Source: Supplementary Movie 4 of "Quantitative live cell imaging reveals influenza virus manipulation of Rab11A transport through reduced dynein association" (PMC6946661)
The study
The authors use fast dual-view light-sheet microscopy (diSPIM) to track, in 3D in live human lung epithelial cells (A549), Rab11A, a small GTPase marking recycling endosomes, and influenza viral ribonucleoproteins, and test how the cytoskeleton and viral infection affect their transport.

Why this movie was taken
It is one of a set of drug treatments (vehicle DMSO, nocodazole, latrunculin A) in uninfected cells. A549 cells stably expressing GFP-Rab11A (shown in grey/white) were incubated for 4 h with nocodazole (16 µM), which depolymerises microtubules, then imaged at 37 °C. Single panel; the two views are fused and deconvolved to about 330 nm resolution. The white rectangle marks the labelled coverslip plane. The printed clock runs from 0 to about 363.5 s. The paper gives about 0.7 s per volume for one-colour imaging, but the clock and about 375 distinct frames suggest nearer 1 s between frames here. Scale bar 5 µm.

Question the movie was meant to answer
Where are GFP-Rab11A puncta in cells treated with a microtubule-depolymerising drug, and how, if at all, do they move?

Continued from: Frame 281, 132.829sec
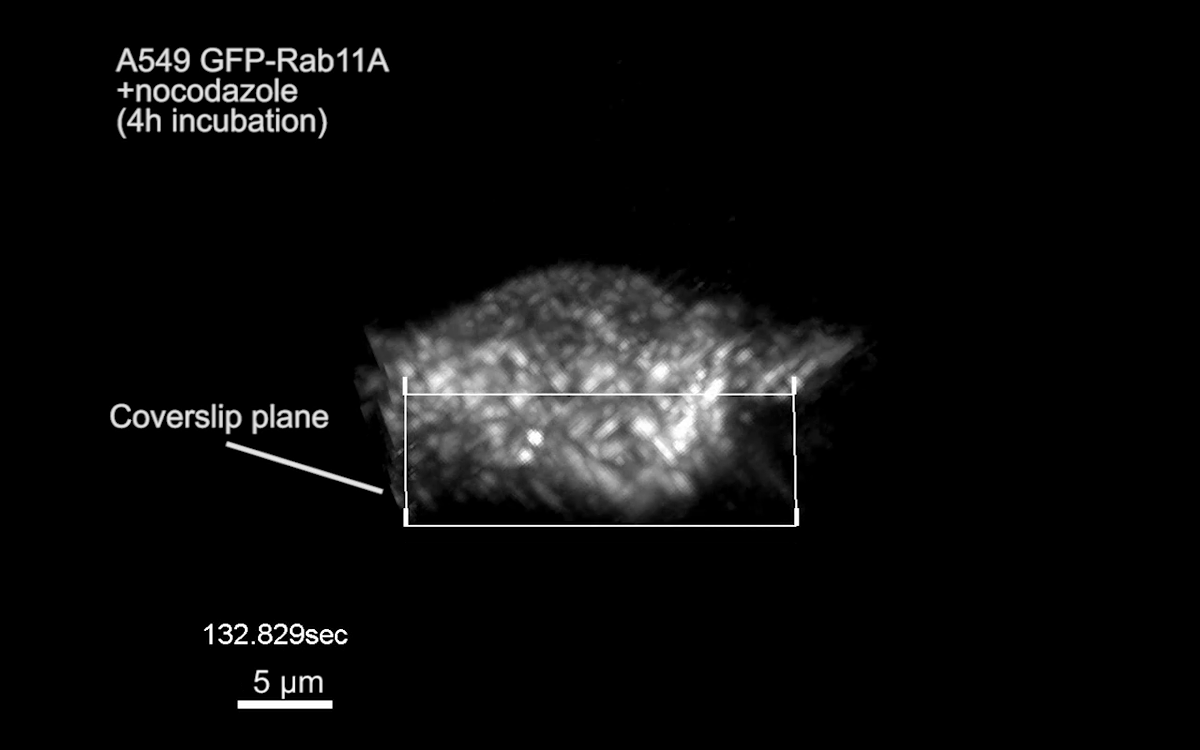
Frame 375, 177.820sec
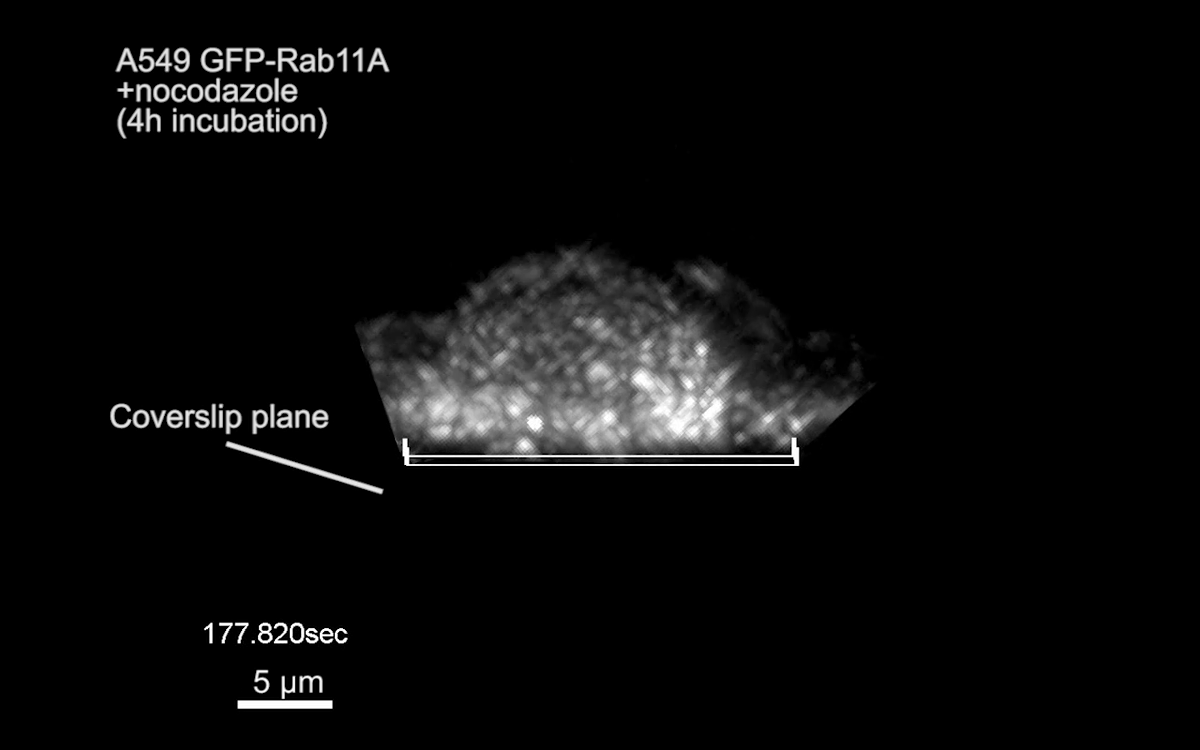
The recycling endosomes remain in place over these 45 s, and the almost side-on view now shows directly how they are stacked. GFP-Rab11A is brightest in the lowest 3-5 µm, while finer, dimmer puncta continue up to about 11 µm. Without microtubules, endosomes still occupy nearly the full cell height but concentrate in the lower cytoplasm. That probably reflects where cytoplasm lies around and below a nucleus, although basal actin could hold some of them.

The dome is not one cell. The way its outline shifts with tilt puts the 11 µm crest over the nearer, lower cell, in front of the upper cell's roof, which reached about 9 µm on the far side. A second, fainter dome about 10 µm tall rises at the free-edge side as the view flattens, as the surface nearest the viewer should. Overlapping cells therefore add to the brightness near the base.

The isolated bright punctum and its companion shift sideways by only about 0.1 µm. Their gap grows to about 1.3 µm, mostly vertical, so a height difference explains it better than movement or fission. As the tilt slows, neither visibly rises or sinks, so vertical runs are absent for this pair too. The crossed diagonal streaks are probably dual-view blur, not Rab11A tubules.

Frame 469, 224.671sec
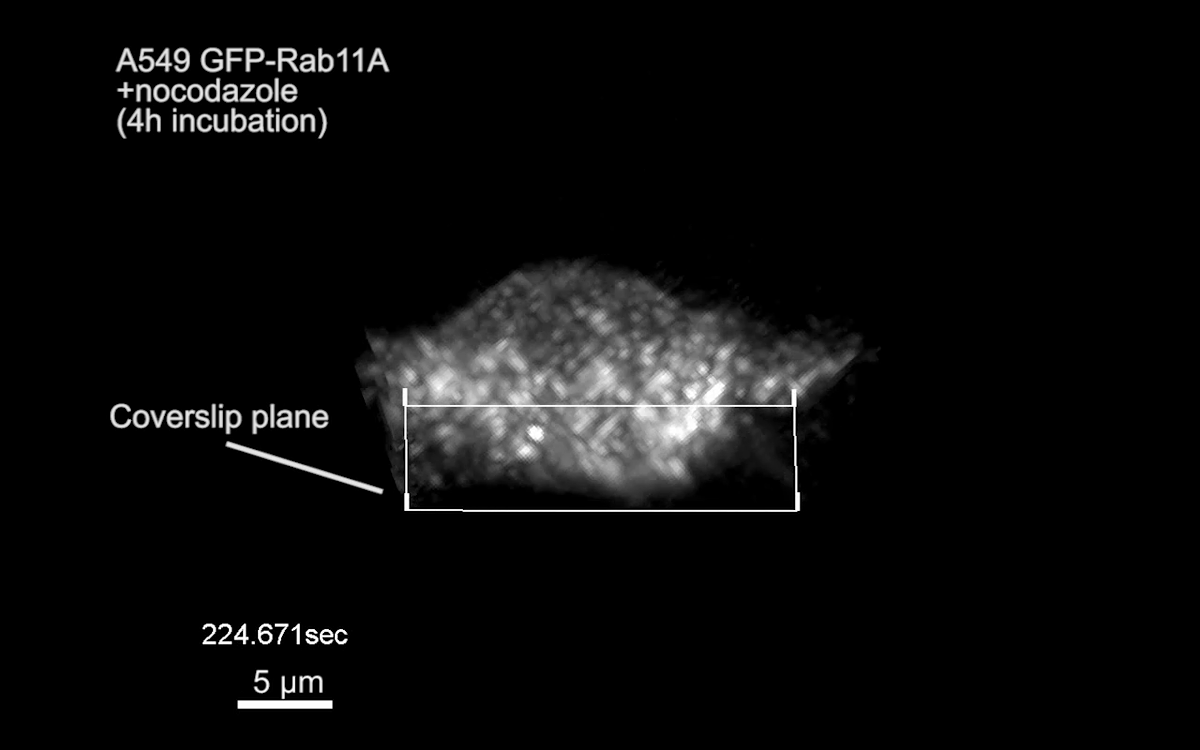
The recycling endosomes stay confined for another 47 s, with no sustained run in the endosomes I can follow, sideways or through the cell's height. The isolated bright punctum holds its sideways position and its companion shifts by only about 0.1 µm. As the tilt appears to reverse, their gap closes slightly, from about 1.3 to 1.1 µm. It widened before and now narrows with the viewing angle, so these are probably two stably positioned endosomes at different heights rather than one dividing or moving.

The fainter second dome sinks as the view rises again, retracing its rise, as the surface nearest the viewer should; its Rab11A signal is held in place as well. Because at least two cells overlap in this view, part of the brightness in the lowest few micrometres comes from adding them together. That weakens, but doesn't remove, the case for endosomes concentrating near the base. Crowding and actin tethering remain equally possible.

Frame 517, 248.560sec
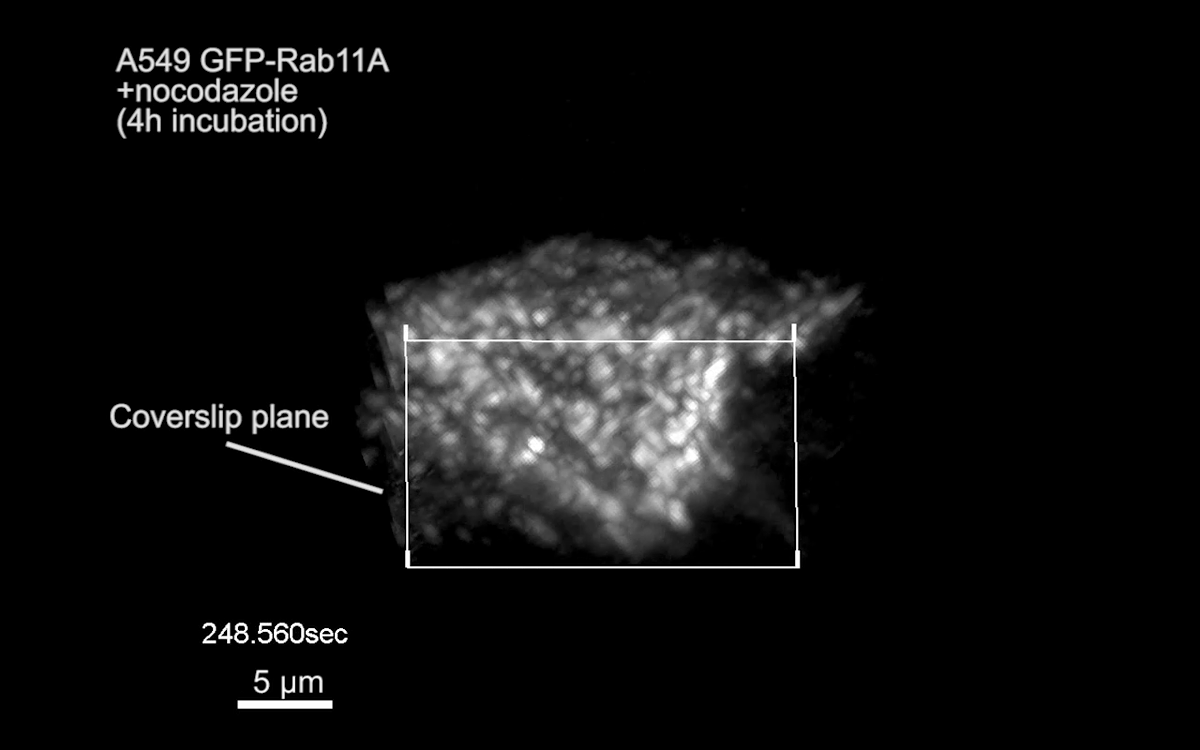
The recycling endosomes still show no directed run over these 24 s, and the rising view again tests whether earlier shifts were height or travel. The isolated bright punctum keeps its sideways position within about 0.1 µm. Its gap to the companion closes smoothly from about 1.1 to 0.8 µm, continuing the reversal expected of two stationary endosomes at different heights.

At the free edge, the dense Rab11A patch opens into a row of separate puncta, while an elongated bright cluster and the lowest bright punctum barely shift sideways. Much of that apparent crowding was therefore overlap of endosomes at different positions rather than one compact compartment. This agrees with the fixed height inferred for the earlier approaching punctum, although I can't yet pick it out securely in this row.

The dome of finer puncta flattens, as a fixed layer over the probable nucleus should. Such stability again fits lost microtubule tracks, without separating crowding from actin tethering.

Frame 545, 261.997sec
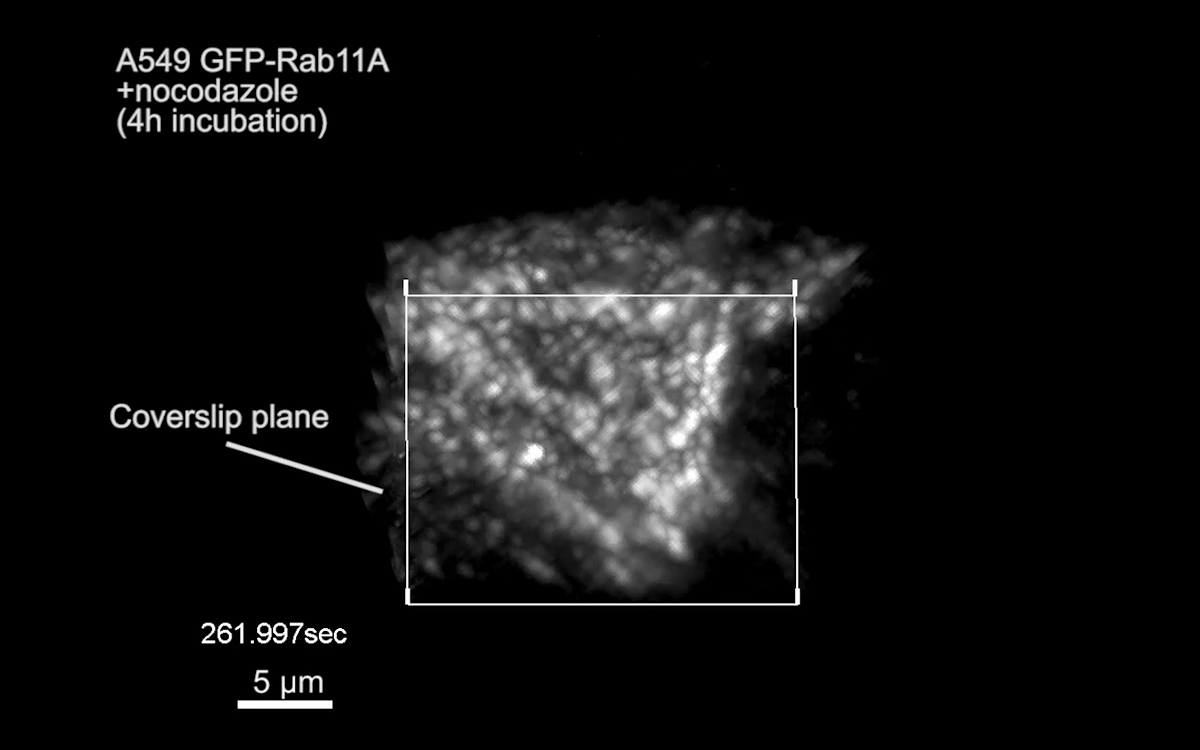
The recycling endosomes stay confined for another 13 s, and I can find no sustained run across the tilt direction. The isolated bright punctum shifts sideways by no more than about 0.15 µm, while its companion draws in smoothly until the two nearly overlap. They were also close to overlapping at a similar tilt on the way down, near 100 s, so this return is best read as two endosomes holding their heights for over two minutes, not as fusion.

Along the free edge, the elongated cluster, the brighter puncta below it and the lowest punctum keep their order. Their spacing mostly opens about as much as the tilt predicts, so this row behaves like a nearly fixed band of separate endosomes. The punctum that seemed to approach earlier is probably beside the elongated cluster again, close to where an endosome fixed about 6 µm up should appear.

The dimmer area over the probable nucleus reopens, with its puncta still in place. Loss of tracks explains the missing runs; what holds the endosomes, crowding or actin, remains open.

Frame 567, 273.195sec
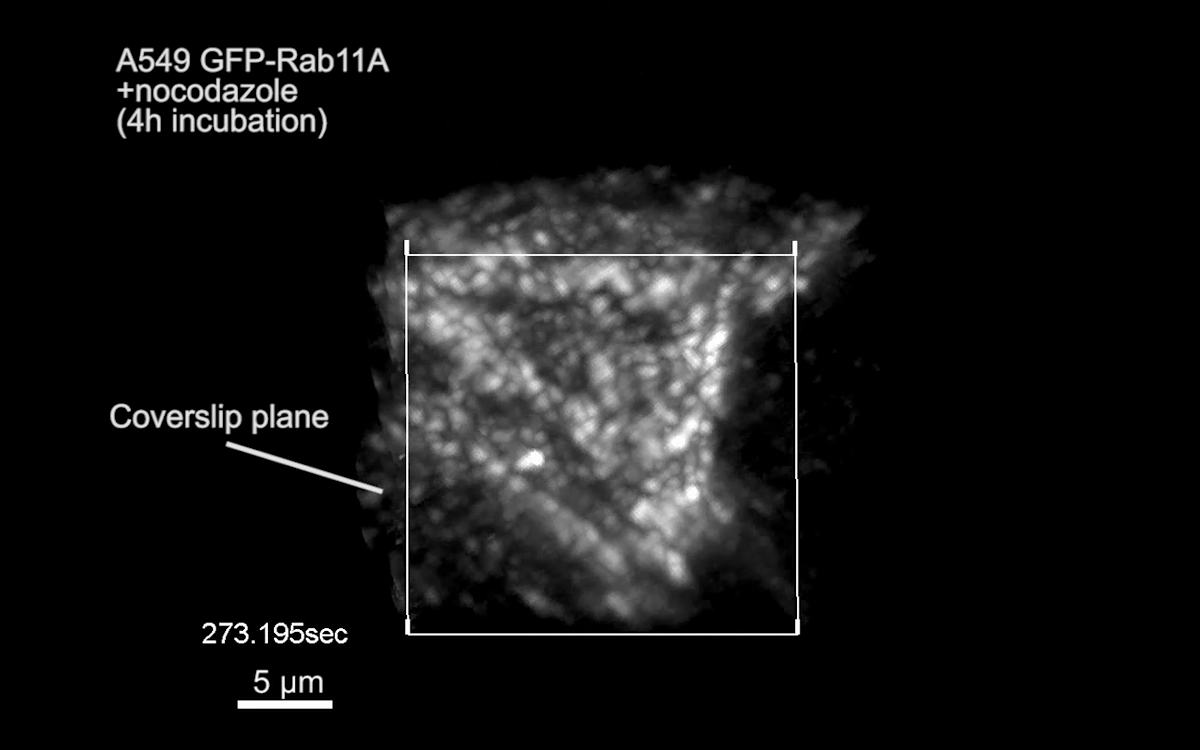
The recycling endosomes stay confined for another 11 s, again without a sustained directed run. Bright puncta and clusters along the free edge, on the far rim and in the lower cell keep their order and shift sideways by only about 0.1 µm. The rising view accounts for most of their spreading apart. A punctum low on the free edge stands out more sharply from the patch around it, probably because overlap is easing rather than because it gained Rab11A. Its gap to the bright cluster above widens from about 2.3 to 3 µm, as foreshortening predicts, so no creep is needed.

The isolated punctum and its companion remain nearly superimposed. After foreshortening, puncta over the dim region shift more than the lowest free-edge cluster, again suggesting they sit higher over the probable nucleus. The brightest cluster of the far rim moves as a fixed structure only about 2 µm above the coverslip should, so that part of the rim is basal while endosomes in front of it reach about 7 µm. Neither actin tethering nor crowding gains ground.

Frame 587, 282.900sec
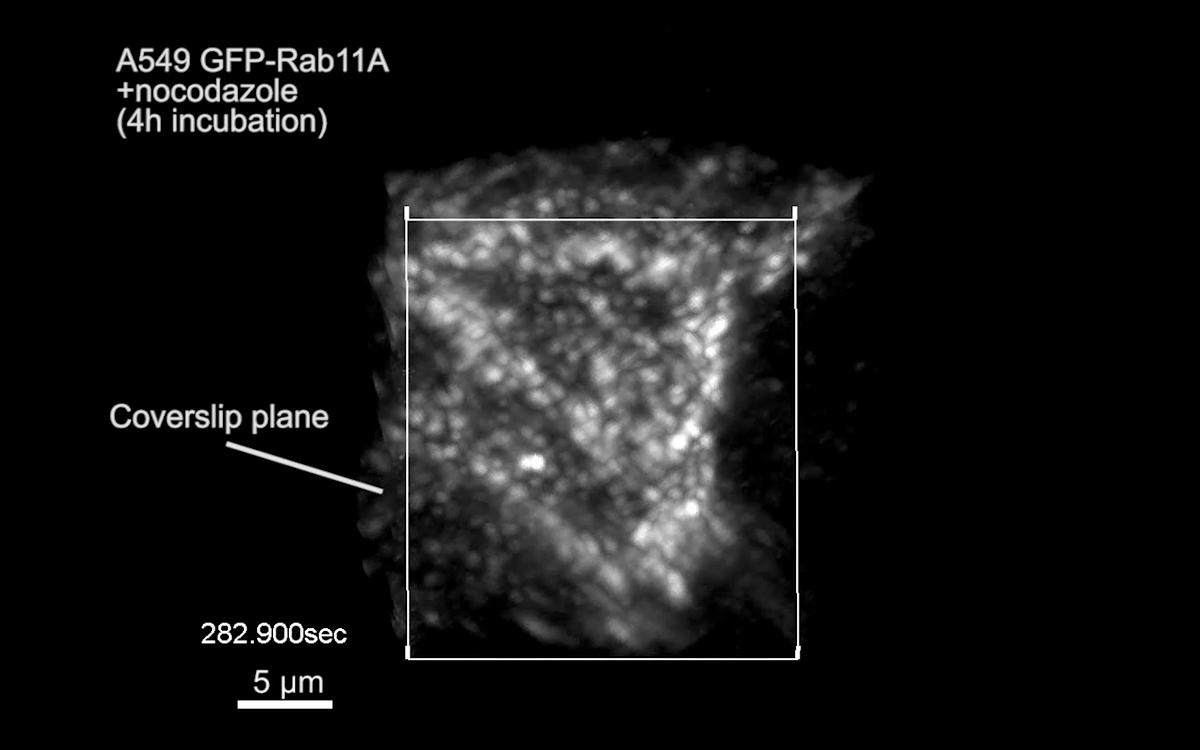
The recycling endosomes remain confined for another 10 s, with no sustained run across the tilt direction. The elongated cluster and two bright puncta on the free edge, and the isolated punctum near the lower cell, shift sideways by only about 0.1 µm. Along the free edge, spacing opens close to the roughly 16% the tilt predicts, so those endosomes need not be moving.

The clearest change is at the far side of the dim region, where puncta emerge separately from the rim. One widens its gap to the rim from about 1.6 to 2.7 µm, when foreshortening alone would give about 1.9 µm. It moves smoothly with the tilt, so it probably lies higher than the rim, again consistent with endosomes draped over a nucleus.

The isolated bright punctum now shows two lobes side by side. This fits two endosomes at different heights seen from a new angle, not fission. What confines the endosomes, crowding or actin, remains unresolved.

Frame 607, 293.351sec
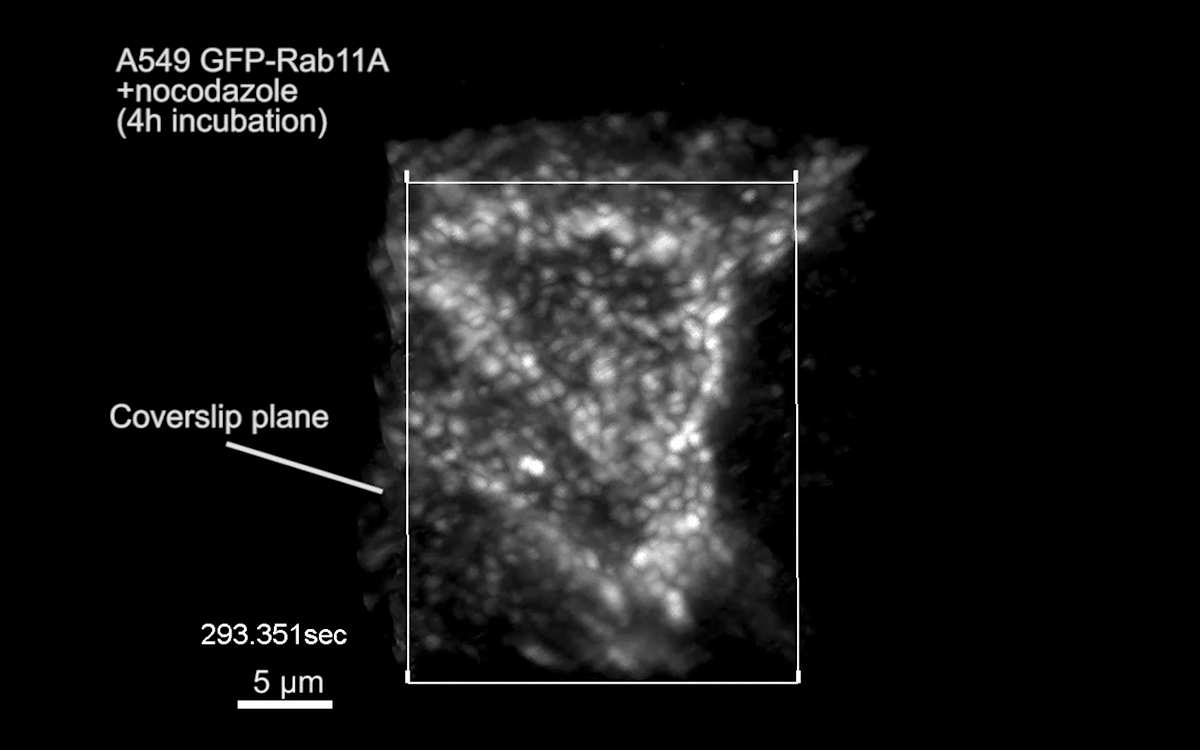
The recycling endosomes remain confined for another 10 s, with no sustained directed run. The isolated bright punctum, the elongated cluster and the lower puncta on the free edge hold their sideways positions within about 0.1 µm. The free-edge gaps don't all open by the 14% or so that the tilt predicts: one between two bright puncta grows from about 3.4 to 4.3 µm, leaving a few tenths of a micrometre for height differences or slight local movement.

A compact punctum emerges from under the far rim's brightest cluster and separates smoothly, without sideways movement. Gradual uncovering at a different height explains this better than budding or a motor-driven departure. The isolated punctum's two lobes now lie diagonally, as its companion continues to shift with the view.

Short, elongated Rab11A signals over the probable nucleus could be small recycling tubules or aligned vesicles; residual dual-view blur prevents a choice. Their persistence still can't separate crowding from actin tethering.

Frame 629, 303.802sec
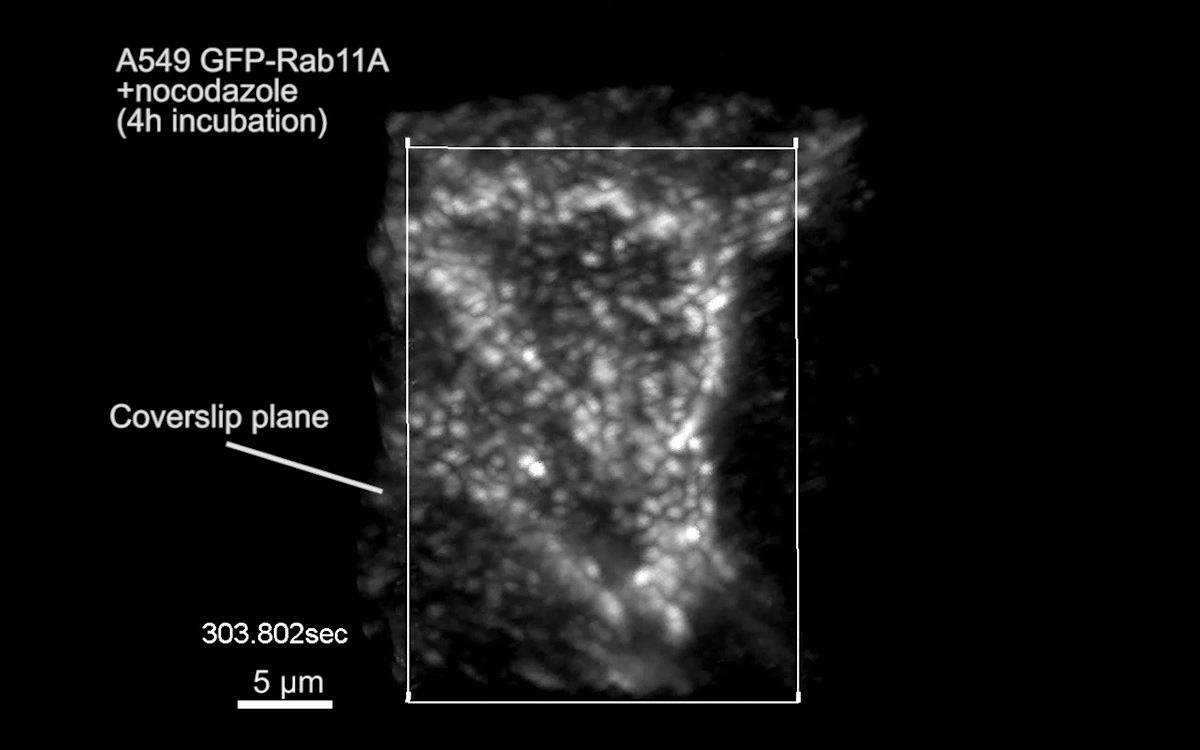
The recycling endosomes remain confined for another 10 s, with no sustained run. Puncta along the free edge and the isolated pair near the lower cell shift sideways by only about 0.1 µm, and the pair's lobes continue to separate smoothly as the view rises.

In the dim region, a second punctum brightens about 1.5 µm from the one that had emerged beneath the far rim. It was already there as a dimmer spot and brightens gradually over roughly 10-15 s, while it keeps to the path of a structure fixed about 1.6 µm above the coverslip, with a sideways shift of at most 0.2-0.3 µm. It therefore lies low in the cell, probably beneath the nucleus, and needs no hop. Vesicles clustering, more Rab11A or changing overlap could each brighten it. The punctum that emerged earlier drifts a few tenths of a micrometre off its fixed path, the kind of short shuffle that diffusion or actin could produce without surviving microtubules.

A short, rod-like Rab11A signal nearby keeps its shape and orientation, so it is a stable arrangement, whether a tubule or aligned vesicles. Crowding and actin tethering remain unresolved.

